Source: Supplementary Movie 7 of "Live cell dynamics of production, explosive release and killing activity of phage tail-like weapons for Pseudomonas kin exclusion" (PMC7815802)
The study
The authors examine R-tailocins, phage tail-like particles encoded in the genomes of plant-associated Pseudomonas bacteria, and use live-cell imaging to ask what part they play when closely related strains compete.

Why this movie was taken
It is one of a set comparing CHA0 variants with different viral particle genes, each mixed with the related strain Pf-5. Here P. protegens CHA0 Δtail2ΔmyoΔsiph, which keeps only the genes for tailocin #1, is mixed 1:1 with P. protegens Pf-5 on an agarose patch. CHA0 was not treated with mitomycin C, the drug used elsewhere to induce tailocins. Pf-5 carries mTurquoise2 (blue); CHA0 is not blue, and the tailocins are not labelled. Left: bright field (phase contrast) with the blue signal overlaid; right: the blue (CFP) channel alone. White arrows, where present, were added by the authors. Images every 5 min; the printed clock runs from 60 to 325 min, probably time since the strains were mixed. Scale bar 5 µm.

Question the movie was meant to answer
What happens to the cells of each strain over time when Pf-5 grows beside CHA0 that can make only tailocin #1?

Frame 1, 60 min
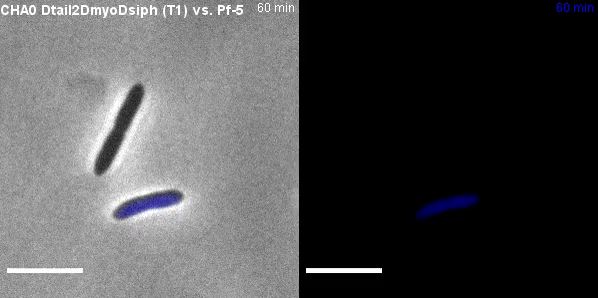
Two closely related Pseudomonas protegens strains share an agarose patch: Pf-5, marked by cytoplasmic mTurquoise2, and an unlabelled CHA0 variant that keeps only the genes for tailocin #1. R-tailocins resemble headless contractile phage tails. In other systems, they assemble in the cytoplasm, often after DNA damage, and escape when the producer lyses explosively, so releasing them costs that cell its life. Tail fibres then bind surface sugars, usually lipopolysaccharide, on a susceptible neighbour; the sheath contracts, drives the tube through the envelope and collapses the membrane potential. Without mitomycin C, any induction here must be spontaneous or provoked by the neighbour. The test is whether CHA0 lyses and whether Pf-5 then dies or keeps growing. The particles are invisible, so cell fate must report their action.

At 60 min both cells look intact. The CHA0 rod is phase-dark from pole to pole, indicating a dense, retained cytoplasm, and at about 6.5 µm with a slight waist near midcell it is probably preparing to divide. The slightly curved Pf-5 cell, nearly 5 µm long, holds mTurquoise2 throughout its interior, so its envelope is not grossly breached. They lie less than 2 µm apart without touching, so released particles would have only a short distance to diffuse. Neither strain shows lysis yet.

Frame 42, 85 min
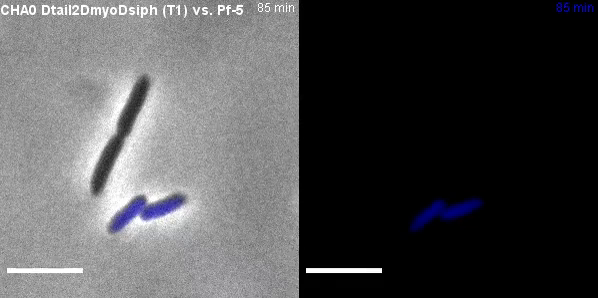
Both strains are growing and dividing, so neither the release of tailocin #1 nor an attack by it is evident. The CHA0 rod elongates from about 6.5 to 8.5 µm, and the waist noted earlier deepens into a clear midcell constriction, confirming that it was preparing to divide. Its two halves remain end to end and phase-dark, so cytokinesis may be nearly complete, though phase contrast cannot show whether the cytoplasms have separated.

Pf-5 goes further. It constricts gradually until about 80 min, then within the next 5 min its daughters, each about 3 µm long, abruptly slip past each other at their new poles. Septum building, normally organised by FtsZ, is probably followed by cleavage of the shared wall, letting stress from elongation against the agarose push the daughters out of line. Both retain mTurquoise2, so this is division rather than lysis. Each strain has lengthened by roughly a third, arguing against Pf-5 being inhibited by its neighbour so far.

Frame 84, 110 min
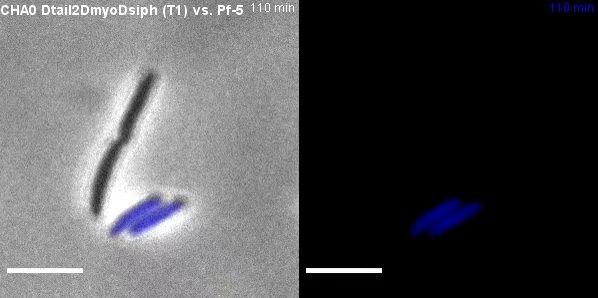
Both strains keep growing, and neither shows lysis or arrest, so there is still no sign that tailocin #1 has been released or has struck Pf-5. Each Pf-5 daughter lengthens from about 3 to 4 µm, and the pair slides steadily from a staggered line to side by side. Their old, outer poles stay nearly fixed while the new poles move past each other. Old poles probably grip the surface more strongly, as reported in other rod-shaped bacteria, so wall growth along each rod drives this sliding without motility. mTurquoise2 persists in both daughters; the weakly labelled tip of one is probably a slight overlay offset or tilt, not leakage.

The CHA0 pair lengthens to about 10 µm, proportionally less than Pf-5. It kinks at the constriction as the half nearer Pf-5 curves, suggesting nearly separate daughters under growth stress. Continued phase-dark contents argue against lysis, but cannot exclude tailocins assembling inside.

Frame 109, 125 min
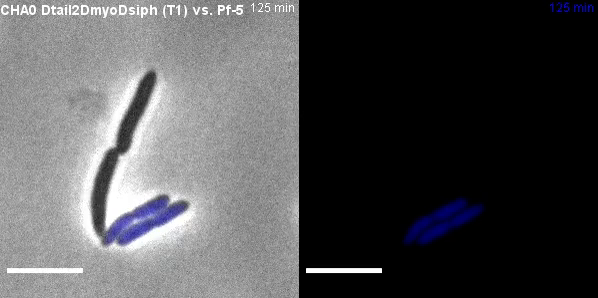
CHA0 completes its division and grows into contact with Pf-5, yet neither strain is harmed, so touching a competitor has not triggered visible lysis. The two CHA0 daughters, now about 6 µm each, show separate rounded poles that have slipped slightly past each other, as Pf-5's did earlier. CHA0 probably cleaved its shared septal wall later than Pf-5, at greater length. The daughter nearer Pf-5 keeps bending as it elongates, and by 120 min its old pole meets the tip of a Pf-5 cell.

Both Pf-5 daughters reach about 5 µm and show midcell waists, so they are entering another round of division roughly 45 min after the last. Sharper focus at 125 min makes the waists and poles clearer. Retained mTurquoise2 and continued elongation argue against membrane collapse in Pf-5. Tailocins need release rather than contact to reach a target, and CHA0's phase-dark daughters show none has lysed to release them.

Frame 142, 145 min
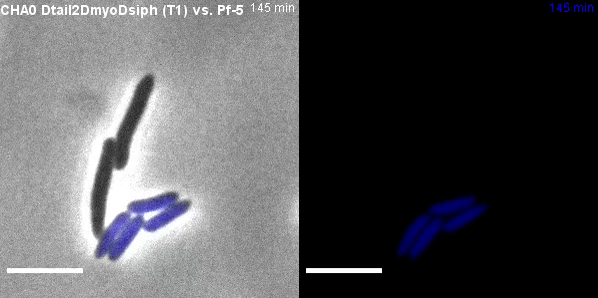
Pf-5 completes another division, so CHA0 contact has not stopped its cell cycle. The two Pf-5 sisters divide almost in step: their waists deepen at 130 min and gaps separate four cells by 135 min, about 50 min after the previous split. The daughters then pivot at their new poles, and by 145 min the chains buckle into two angled pairs, probably as elongation meets resistance from gripped outer poles. All four retain mTurquoise2 and together are nearly a third longer than their mothers were at 125 min, arguing against tailocin damage.

CHA0 behaves differently. Its bent daughter straightens as the new poles slip past each other, fastest by 130 min, suggesting release of stored bending stress. Yet each daughter lengthens by only about a tenth, to roughly 6.5 µm, without a clear new waist. CHA0 therefore seems to be slowing, though both daughters stay phase-dark and unlysed. Stress or early tailocin induction could explain this, but so could ordinary strain or cell-to-cell variation.

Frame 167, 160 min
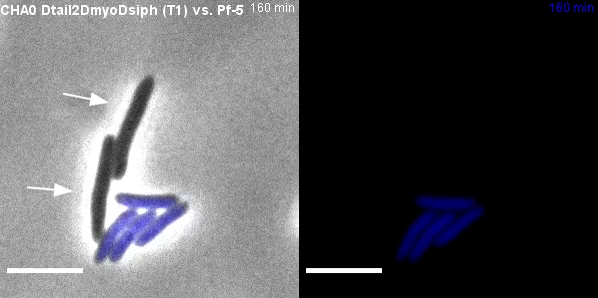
CHA0 keeps elongating slowly while Pf-5 grows faster, and no cell of either strain lyses, so tailocin #1 still shows no visible sign of release. The authors' arrows mark one CHA0 daughter at 150 min and the other from 155 min, probably flagging their coming fate, but both remain phase-dark with smooth outlines. Each lengthens by less than a tenth, to about 7 µm, with no clear waist. The slowdown noted earlier has therefore not become arrest. Long, undivided cells would fit a DNA-damage response, which induces tailocins in other pseudomonads, but CHA0 was already long at its previous division.

Each Pf-5 cell gains roughly a quarter. One swings its inner pole toward CHA0, mostly by 155 min, until it lies across its relatives, while its former partner slides alongside the other pair. Growth against gripped poles and neighbours probably drives this repacking. All four retain mTurquoise2, arguing against envelope rupture.

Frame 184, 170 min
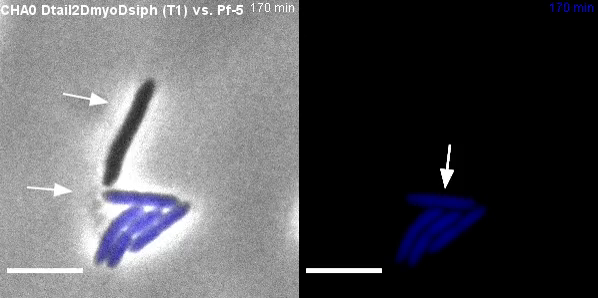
The CHA0 daughter nearer Pf-5 lyses, the first cell death here and the first plausible release of tailocin #1. It is still phase-dark and smooth at 165 min, but by 170 min only faint debris remains, so its wall failed within 5 min. That fits explosive lysis, in which holins let an endolysin reach and cut the peptidoglycan until turgor bursts the cell, though tailocin release itself is unseen. In P. aeruginosa such cells round up within seconds and most burst within a minute (PMC4834629), so images 5 min apart would miss that step. A Pf-5 pole reaches its flank by 165 min, but contact need not be the trigger: another Pf-5 cell has touched this CHA0 lineage since 120 min.

The surviving CHA0 sister stays phase-dark, straightens and swings its inner pole into the vacated space. Pf-5 is still growing and dividing: the arrowed cell beside the lysis site has lengthened from about 4 to 4.5 µm since 160 min, and an inner cell of the pack pinches at midcell, about 35 min after its last division. All Pf-5 cells retain mTurquoise2, so no damage is visible yet.

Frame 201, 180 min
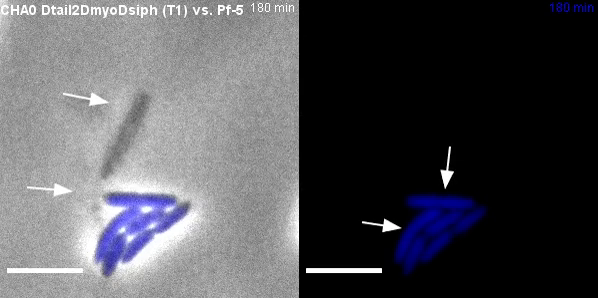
The second CHA0 daughter now lyses, so both CHA0 cells in view have died within about 15 min. At 175 min it is still phase-dark and about 7.5 µm long; by 180 min it is a pale rod of about 6 µm. Loss of cytoplasm lowers its optical density, and loss of turgor probably lets the stretched wall recoil. The first daughter left only scattered debris, but this one keeps a rod-shaped ghost, perhaps because it was caught earlier in wall breakdown. Near-synchronous death fits shared induction in sisters, though an attack by Pf-5 is not excluded.

Pf-5 now splits into two behaviours. By 175 min the inner cell and the outer-flank cell have each divided, making six cells, and the inner pair keeps lengthening. The two cells facing the lysis site nearly stop: the one across the pack stays at about 4.5 µm from 170 min, and its newly arrowed curved neighbour gains under 5%. Both also brighten by roughly a quarter to a third, mostly within 5 min of the first lysis, while the inner pair brightens by under a tenth. Growth arrest so soon and so near fits hits by tailocin #1; leaking ions and water might concentrate their label, though this is a guess. All six retain mTurquoise2.

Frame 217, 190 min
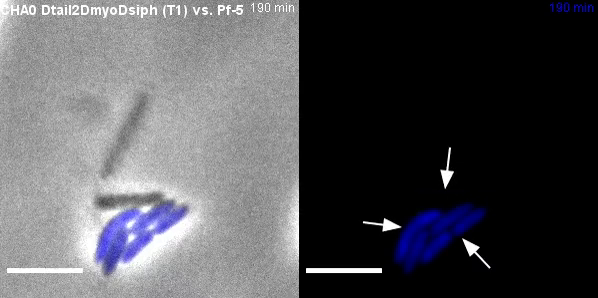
The Pf-5 cell lying across the pack dies, the first loss of the competitor and about 10–20 min after the two CHA0 lyses. It still holds mTurquoise2 at 185 min, but by 190 min the label is gone and a grey rod remains, slightly shortened to about 4.4 µm. A tailocin tube should collapse the membrane potential but is probably too narrow to pass a fluorescent protein, so this abrupt leak suggests later, wider envelope failure. This cell had stopped lengthening at about the time of the first CHA0 lysis, so arrest came some 15–20 min before the leak. The order fits killing by released tailocin #1, though Pf-5's own lytic genes or another CHA0 product could also explain it.

The other five Pf-5 cells keep mTurquoise2. The two on the flank away from CHA0 gain under 5% in length over these 10 min and brighten by 15–20%, as the cells facing CHA0 did earlier, so the arrest seems to be spreading. Such a stall would fit de-energised membranes in still-sealed cells. The inner sisters are different: they keep elongating, at perhaps half the earlier Pf-5 rate, so not every cell in the pack has been disabled.

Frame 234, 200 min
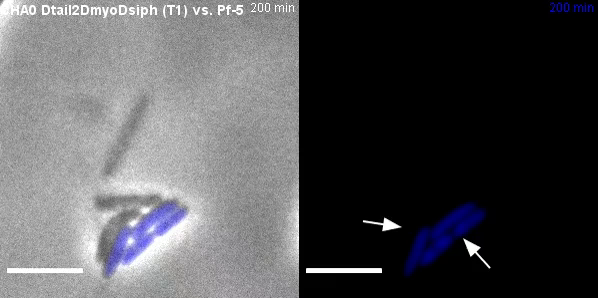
A second Pf-5 cell now dies, extending killing from the cell that faced the CHA0 lysis sites to its curved neighbour on the pack's flank. This neighbour was among the brightest cells at 190 min, but by 195 min it has lost its mTurquoise2, about 15 min after the second CHA0 daughter lysed. The two dead cells behaved alike: both stopped lengthening and brightened after the first CHA0 lysis, then leaked. The order and the nearness to CHA0 fit tailocin #1 diffusing in from that side, with survivors perhaps taking fewer or later hits. Something released by the first dead Pf-5 cell could also explain it.

Both dead cells keep their rod shapes, the second still curved, so much of the peptidoglycan wall probably survives. They stay fairly phase-dark just after losing the label and pale by 200 min, suggesting that small soluble proteins escape before bulkier cytoplasm.

The other four Pf-5 cells retain mTurquoise2. The outer-flank pair hardly lengthens and its label becomes patchy, possibly as the cytoplasm condenses. The inner sisters still lengthen, sliding past each other at their new poles, so they evidently keep enough energy to build wall.

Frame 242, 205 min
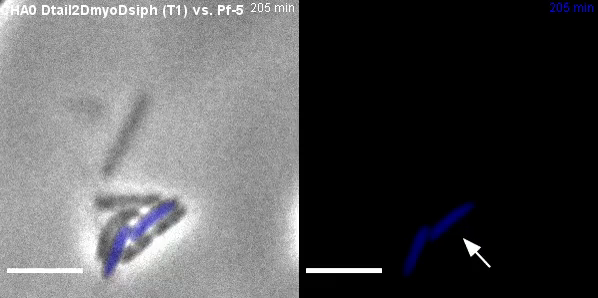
Killing now reaches the flank of the pack farthest from the lysed CHA0 cells, where the end-to-end row of Pf-5 loses all its mTurquoise2 between 200 and 205 min. This row is a pair of sister cells that separated by 175 min, so four of six cells have lost their label, 25 min after the second CHA0 lysis. Rupture of both within one interval could reflect similar tailocin doses, a shared division history, or cytoplasms still partly joined at the septum.

The two labelled survivors lie between the dead cells, so killing is not a simple front advancing from the CHA0 side. This weakens the earlier proximity argument. Tailocins may diffuse around the pack and strike exposed flanks first, while neighbours shield inner cells. But the survivors are also sisters, from the inner cell that divided at about 165–175 min, so a property inherited from their mother could equally have protected both.

The newly emptied rods stay in place and fairly phase-dark, again suggesting leakage through a still-shaped wall. Their failure follows at least 20 min with almost no growth. The survivors, in contrast, have lengthened by roughly a fifth since 180 min, so they were not de-energised at once.

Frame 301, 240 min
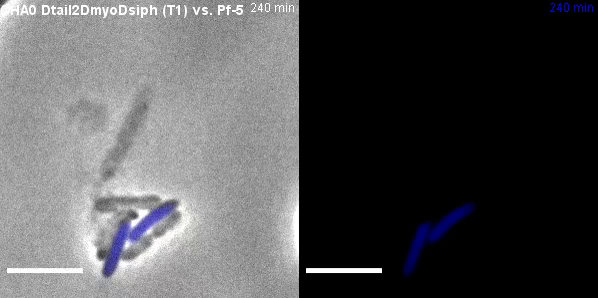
Killing by envelope rupture pauses, and the two remaining Pf-5 cells slow almost to a halt. For 35 min both keep mTurquoise2; its level climbs, drops at 230 min with the focus change, then climbs again, so leakage is not the cause of the dip. They measure about 3.5 µm each, have gained only a few percent since 205 min and show no new division. At the earlier Pf-5 pace, they should have lengthened by around half. A late or partial hit by tailocin #1 could have cut their energy supply, and so could stress from the lysed neighbours. Complete loss of membrane energy fits less well, because they went on elongating while their neighbours died. Regrowth or a membrane-potential dye would be needed to settle it.

No new lysis may mean few active particles remain: both visible producers are gone, and a contracted tailocin cannot fire again.

The dead Pf-5 cells empty further at different rates. The curved cell and the outer row pale and become patchy, with dense material left mainly at the curved cell's ends, while the cell across the pack remains a rod. Contents probably continue to leak or degrade, although sharper focus from 230 min exaggerates the granularity.

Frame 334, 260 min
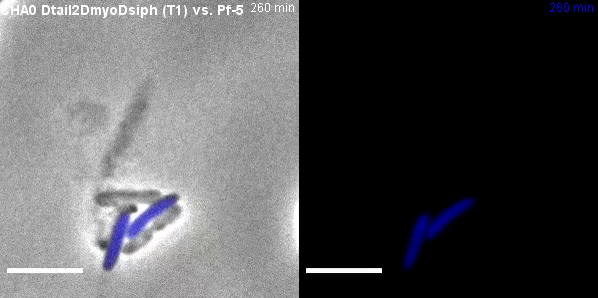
The two sealed Pf-5 survivors are not fully arrested: they creep forward while no further cell ruptures. It is now 55 min since the last cells lost their label, longer than the 45–50 min Pf-5 earlier took between divisions. Over these 20 min one gains about 3% in length and the other about 8%, against roughly a quarter in 15 min before CHA0 lysed. Neither shows a waist. Slow wall building needs precursors and some energy, so complete, lasting de-energisation by tailocin #1 becomes less plausible than partial injury or a stress response. Starvation remains possible, because no unexposed Pf-5 cell in view serves as a control.

Their mTurquoise2 brightens by nearly a fifth at constant focus. Continued protein synthesis with little dilution by growth would do this, but doomed cells also brightened earlier, and illumination may vary, so the rise alone does not prove health.

The dead cells keep decaying slowly. The curved Pf-5 cell's middle is almost empty, and its dense end remnants shrink or fade slightly, while the cell across the pack still holds its rod outline. Residual cytoplasm is probably leaking or being digested inside walls that persist to different degrees.

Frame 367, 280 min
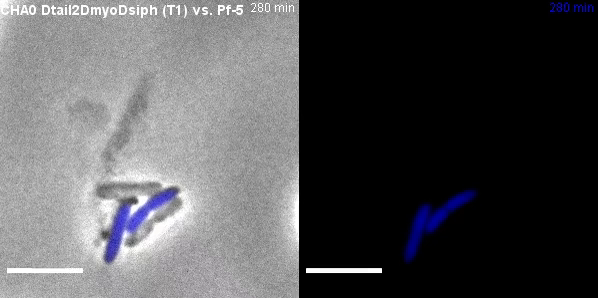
One sealed Pf-5 survivor begins to constrict. The label of the curved survivor narrows near midcell at 275 min and more clearly at 280 min, about 105–115 min after this cell was born and 75 min after the last rupture. That is more than twice the earlier Pf-5 division interval, so its cell cycle is delayed rather than abolished. Septum building, normally led by FtsZ, needs GTP and wall precursors, so this cell probably still makes energy. Both survivors also keep lengthening slightly, by 3–4% in 20 min, and retain brightening mTurquoise2. Lasting collapse of membrane energy after a tailocin #1 hit now fits poorly; a sublethal hit, an escape or a stress-slowed cycle fits better.

The dead CHA0 cell changes too. Its fairly straight ghost kinks near the end facing Pf-5 from 265 min, and by 270 min that end is offset from the rest, with an uneven outline that persists. Its wall is probably losing stiffness as leftover endolysin or the cell's own hydrolases keep cutting peptidoglycan, although settling of the residual contents could contribute. The dead Pf-5 cells mostly hold their shapes, perhaps because their walls were less extensively digested than those of CHA0.

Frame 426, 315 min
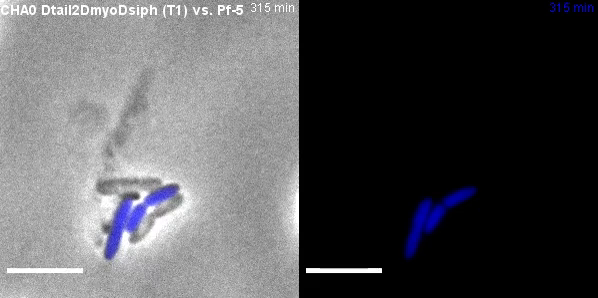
The curved Pf-5 survivor completes its division, so this cell was injured or stressed but not killed. The gap in its mTurquoise2 deepens through 285 and 290 min, is sharpest by about 300 min, and leaves two daughters of about 2 and 2.5 µm that meet at an angle. Mother and then daughters lengthen together by under a tenth in 35 min, so the division takes place with slow growth, at a small total size, as reported in starved or stressed bacteria.

Active constriction needs GTP, wall precursors and, for the outer membrane, Tol-Pal powered by the proton gradient. Together with continued slow elongation, this argues against complete, lasting de-energisation by tailocin #1 in this cell. In P. syringae, a small fraction of cells survives tailocin while staying metabolically active (PMC8092213), so survival here need not mean that no particle was present. The other survivor stays undivided but gains about 5%, and all three sealed cells brighten further and retain their label. The CHA0 ghost thins at its kinked end, consistent with continuing breakdown.

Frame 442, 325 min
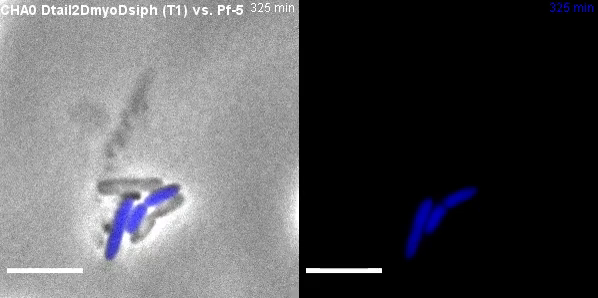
The three sealed Pf-5 cells neither rupture nor measurably grow during the last 10 min. The two daughters stay near 2 and 2.5 µm and the undivided survivor near 4 µm, and their mTurquoise2, which had been rising, levels off. The recent division has not led to faster growth, so whether this lineage recovers remains open. The dead Pf-5 rods and the CHA0 ghost change little.

Over the whole movie, both strains grow and divide until the two CHA0 daughters lyse without mitomycin C. The Pf-5 cells facing them stop growing at about the first lysis, the outer pair after the second, and these four of six cells lose their label within about 35 min of the first lysis. The two inner sisters stay sealed, slow to roughly a tenth of the earlier growth rate, and one divides late. That order fits tailocin #1 released by producers that die in the process, with any benefit going to CHA0 kin outside this view. The movie alone cannot prove it, since the particles are unlabelled and no CHA0 lacking tailocin #1 is shown here for comparison.

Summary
R-tailocins are contractile, phage-tail-like particles. In other systems, the producer lyses to release them, and they puncture susceptible relatives and collapse the membrane potential. Here, CHA0 and Pf-5 first grow and divide side by side. Pf-5 splits at about 85 and 135 min, and two of its four cells split again by 175 min. CHA0 yields two long daughters by 125 min, which then elongate more slowly. Contact between the strains from about 120 min harms neither visibly.

Without mitomycin C, both CHA0 daughters lyse abruptly, at 165–170 and 175–180 min, probably releasing tailocin #1. The two Pf-5 cells facing them stop lengthening and brighten from about 170 min, and an outer sister pair does so from about 180–185 min. These four lose mTurquoise2, one by 190 min, one by 195 min and the pair by 205 min, although their rod-shaped walls persist. Label loss reports envelope failure, which follows growth arrest by about 15–25 min. The two inner cells, also sisters, stay sealed. They elongate until about 205 min, then slow to roughly a tenth of the earlier rate. One constricts from 275 min and has divided by about 300 min, leaving three labelled cells at 325 min. The CHA0 ghost slowly disintegrates.

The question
In this field, both CHA0 cells lyse, then most Pf-5 cells stop growing and lose envelope integrity. The 60 and 145 min frames show healthy growth of both strains. CHA0 lyses by 170 and 180 min, and Pf-5 cells rupture by 190, 195 and 205 min. By 240 min two labelled, slowly growing cells remain, and at 325 min three, after one divided.

The movie answers clearly what happens to these few cells, but only partly why. The sequence fits killing by released tailocin #1. In other work, purified tailocin #1 kills Pf-5 by recognising its OBC4 and OBC5 O-antigens, and Pf-5 is not sensitive to tailocin #2 (PMC9213528). In a companion movie with CHA0 that makes only tailocin #2, a CHA0 cell also lyses, yet adjacent Pf-5 keeps multiplying to 325 min, its labelled area growing about fourfold from 190 min. This argues against starvation or general CHA0 lysate as the killer, although it is a single different field. The particles remain unseen, and a Pf-5 attack that provoked CHA0 lysis is not excluded.

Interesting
First, doomed Pf-5 cells stop elongating and brighten before they leak. Arrest may mark the hit and rupture a later consequence; brightening may reflect water loss concentrating the label. The timing is fairly certain, its cause is not. A membrane-potential dye imaged every few seconds together with cell volume would test it.

Second, the two survivors are sisters that lie inside the pack. Packing may shield them, or they may share an inherited trait such as altered surface lipopolysaccharide. Their slow growth and late division argue against complete loss of membrane energy. Confidence is low, with one pair; labelled purified tailocins added to packed and isolated cells, followed by transfer to fresh medium, could separate dose, sensitivity and recovery.

Third, the CHA0 sisters lyse about 10 min apart, after 45 min or more as separate cells. They may have inherited a shared induction state, or one shared stress may have acted on both. Confidence is low with one pair; a tailocin-promoter or SOS reporter followed across many lineages, with and without Pf-5, would test this.

